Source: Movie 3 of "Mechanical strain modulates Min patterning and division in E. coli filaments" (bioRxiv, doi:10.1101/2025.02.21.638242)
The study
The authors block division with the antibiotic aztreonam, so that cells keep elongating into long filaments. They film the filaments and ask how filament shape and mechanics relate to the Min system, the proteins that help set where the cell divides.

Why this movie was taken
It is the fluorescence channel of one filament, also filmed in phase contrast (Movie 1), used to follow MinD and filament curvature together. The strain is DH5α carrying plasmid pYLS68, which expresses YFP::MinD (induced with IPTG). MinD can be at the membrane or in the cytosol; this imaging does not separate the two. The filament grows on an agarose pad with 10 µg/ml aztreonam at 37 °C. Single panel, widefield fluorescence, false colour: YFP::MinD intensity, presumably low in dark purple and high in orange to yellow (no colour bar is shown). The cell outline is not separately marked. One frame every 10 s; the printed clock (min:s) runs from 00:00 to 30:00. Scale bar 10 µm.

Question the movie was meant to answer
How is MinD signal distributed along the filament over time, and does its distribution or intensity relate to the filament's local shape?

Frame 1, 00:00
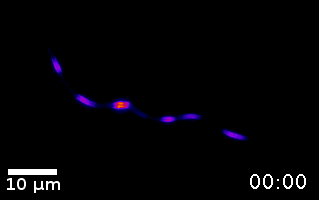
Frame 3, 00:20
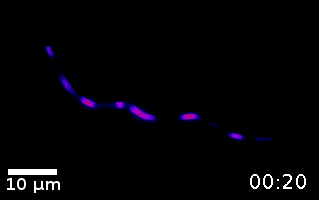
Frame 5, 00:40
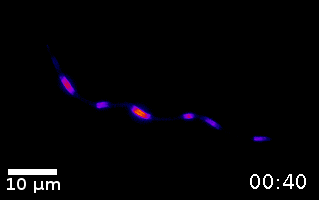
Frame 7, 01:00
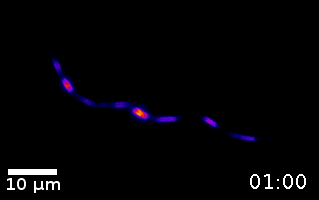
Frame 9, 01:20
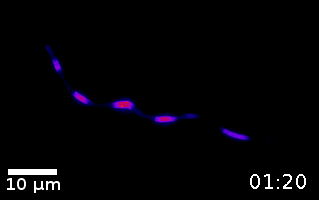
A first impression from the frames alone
The MinD-rich stretch marks the future fold before the strong buckling. Seen: the brightest zone at 00:00 lies just above the bend that later becomes the kink, hairpin and loop. The highest peaks usually stay there or on its flanks (06:00, 07:40, 09:20, 11:00), although MinD leaves every cycle. The local excess (about 1.6–1.7 times the arms, from the summary) is present at about 45° and stays fairly flat while curvature more than doubles. Inference: enrichment does not simply follow how sharp the turn is. It may mark a local property, such as width, a blocked division site or wall state, that also predisposes the site to fold. A shallow bend already existed, so order of cause is open.

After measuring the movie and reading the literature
Brightest MinD at an already existing bend
In one E. coli filament, the stretch that later folds up carries about 1.7 times more of the division-site protein MinD from the first minutes, but it is already the sharpest bend and the thickest part of the cell, so MinD cannot be called an early marker of the fold.

The tests that could show MinD marks a future fold cannot be run here: there is no straight stage, no second MinD filament that can be measured and no neutral marker. What follows is one filament.

E. coli filaments that cannot divide carry a standing wave of MinD. Here one bend sharpens into a hairpin and loop. The first reader noticed that the brightest MinD already sat there at the start and proposed that it marks the fold.

The observation is real. I recovered intensity from the false colour, traced the cell in the matching phase movie and followed bends as the filament grew. With the display floor restored, the excess over the arms is 1.63-1.79 fold in 8 of 8 blocks over 12 minutes, while peak curvature roughly doubles. MinD leaves and returns each cycle.

The early-marker reading is not supported. At frame 1 this is already the sharpest bend, 0.47 per µm against the paper's buckling threshold of 0.5. Early curvature predicts later bending as well as early MinD does, and outside the central zone early MinD does not predict it at all. A second bend also gains MinD, in 7 of 8 blocks. Compared at equal curvature, the fold is only modestly higher (1.42 against 1.33 and 1.23; 1.79 against 1.51), within the scatter. The flat excess is what the paper's logarithmic fit predicts, about 8% for this doubling (arithmetic). So the claim that enrichment does not follow curvature is weak.

One suggestion keeps some ground. The fold site is the thickest part of the filament from the start, 1.03 µm against 0.87 and 0.75 µm in the arms, by five of five width definitions. MinD follows both curvature and thickness along the filament, but these correlations rest mainly on one central zone. The second bend gains MinD without being thick, and bends in Movie 5 are not consistently thick. Thickness may add to the excess; that is inference, and its cause is unknown.

The paper plots this filament: Fig. 2B shows the MinD columns and the curvature ridge from time zero. It attributes MinD accumulation to slower membrane diffusion, and its model brightens only after buckling is imposed. I found no width measurement and no claim of order. The nearest other paper I read, PMC4923923, treats width and Min patterns in shaped cells.

My conclusion: a confirmed observation, already plotted, with an unproven order of events. What remains is a check: add local width to the existing curvature analysis.

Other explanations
1. MinD, or something it reports, predisposes the site to fold (first reader's reading). For: MinD highest at the fold from the first cycles; fold above the second bend in 8 of 8 blocks (1.09-1.64 times). Against: curvature is also higher at the fold in 8 of 8 blocks; early curvature predicts equally well; outside the central zone early MinD does not predict later bending (10 bins, r = -0.43); no frame shows the site straight. About 6%.
2. Thickness alone: a wider stretch has more membrane and volume in the light path. For: r = 0.85 along the filament; thickness at the fold holds steady (about 1.06 to 1.09 µm) while the bend sharpens. Against: excess larger than width predicts; the second bend gains MinD without gaining width (width 0.86-0.87 throughout); weak outside the centre. About 9% as sole cause; likely a contributor.
3. Optical or display artefact. For: the clip inflates ratios; later the loop overlaps itself and seems to leave focus. Against: no overlap or top saturation in frames 1-71, halo and darkness match the left arm at the start, and the paper's curves agree. About 5%.
4. Central position, where compression is greatest. The paper says its grooved pads argue against it; centrality predicts later bending weakly here (r = 0.48-0.54). Not excluded by this one filament.

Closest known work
Nearest: the source preprint (opened). Same filament, same excess from t = 0; it takes curvature as the cause and does not examine order or width. Left as new: only the local thickness at this fold, in one filament.
PMC4923923 (passages read): Min patterns in shaped E. coli; width selects pattern mode, and lipid distribution, hence MinD affinity, is said to depend on curvature. Same: geometry acts on Min. Differs: 3-5 µm wide shaped cells, no folding.
PMC11613459 (passages read): MinD gradient steepens as normal cells elongate; no bent filaments in those passages.
PMC4601790 (abstract only): Min oscillation in flattened, wide cells.
PMC6586900 (abstract only): membrane curvature sorts cardiolipin in nanotubes.
Searches returned no paper with MinD predicting a fold site or local thickness as a covariate; the search covers titles and abstracts of open papers only.

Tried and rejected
My earlier statement that the second bend has no clear MinD excess: withdrawn. It held only for frames 1-9 (0.87 of the left arm); the other 7 blocks are 1.06-1.64.
Partial correlations (0.81 curvature, 0.71 width): not relied on, since the underlying correlations rest mainly on 4 of 14 bins.
Uncorrected integrated ratios (2.2-2.6): inflated by the 200 a.u. clip.
Local elongation: one landmark jumped, so the two right-hand segments were discarded; three left segments grow alike at 1.47-1.58 %/min.
Movie 4 profile: trace unreliable. Movie 5 width: the sharpest bend is thicker in some filaments and thinner in others (0.55 vs 0.67; 0.70 vs 0.51; 0.46 vs 0.50 µm), filtered images and imperfect masks. Frames after about 110 not used (loop overlaps).

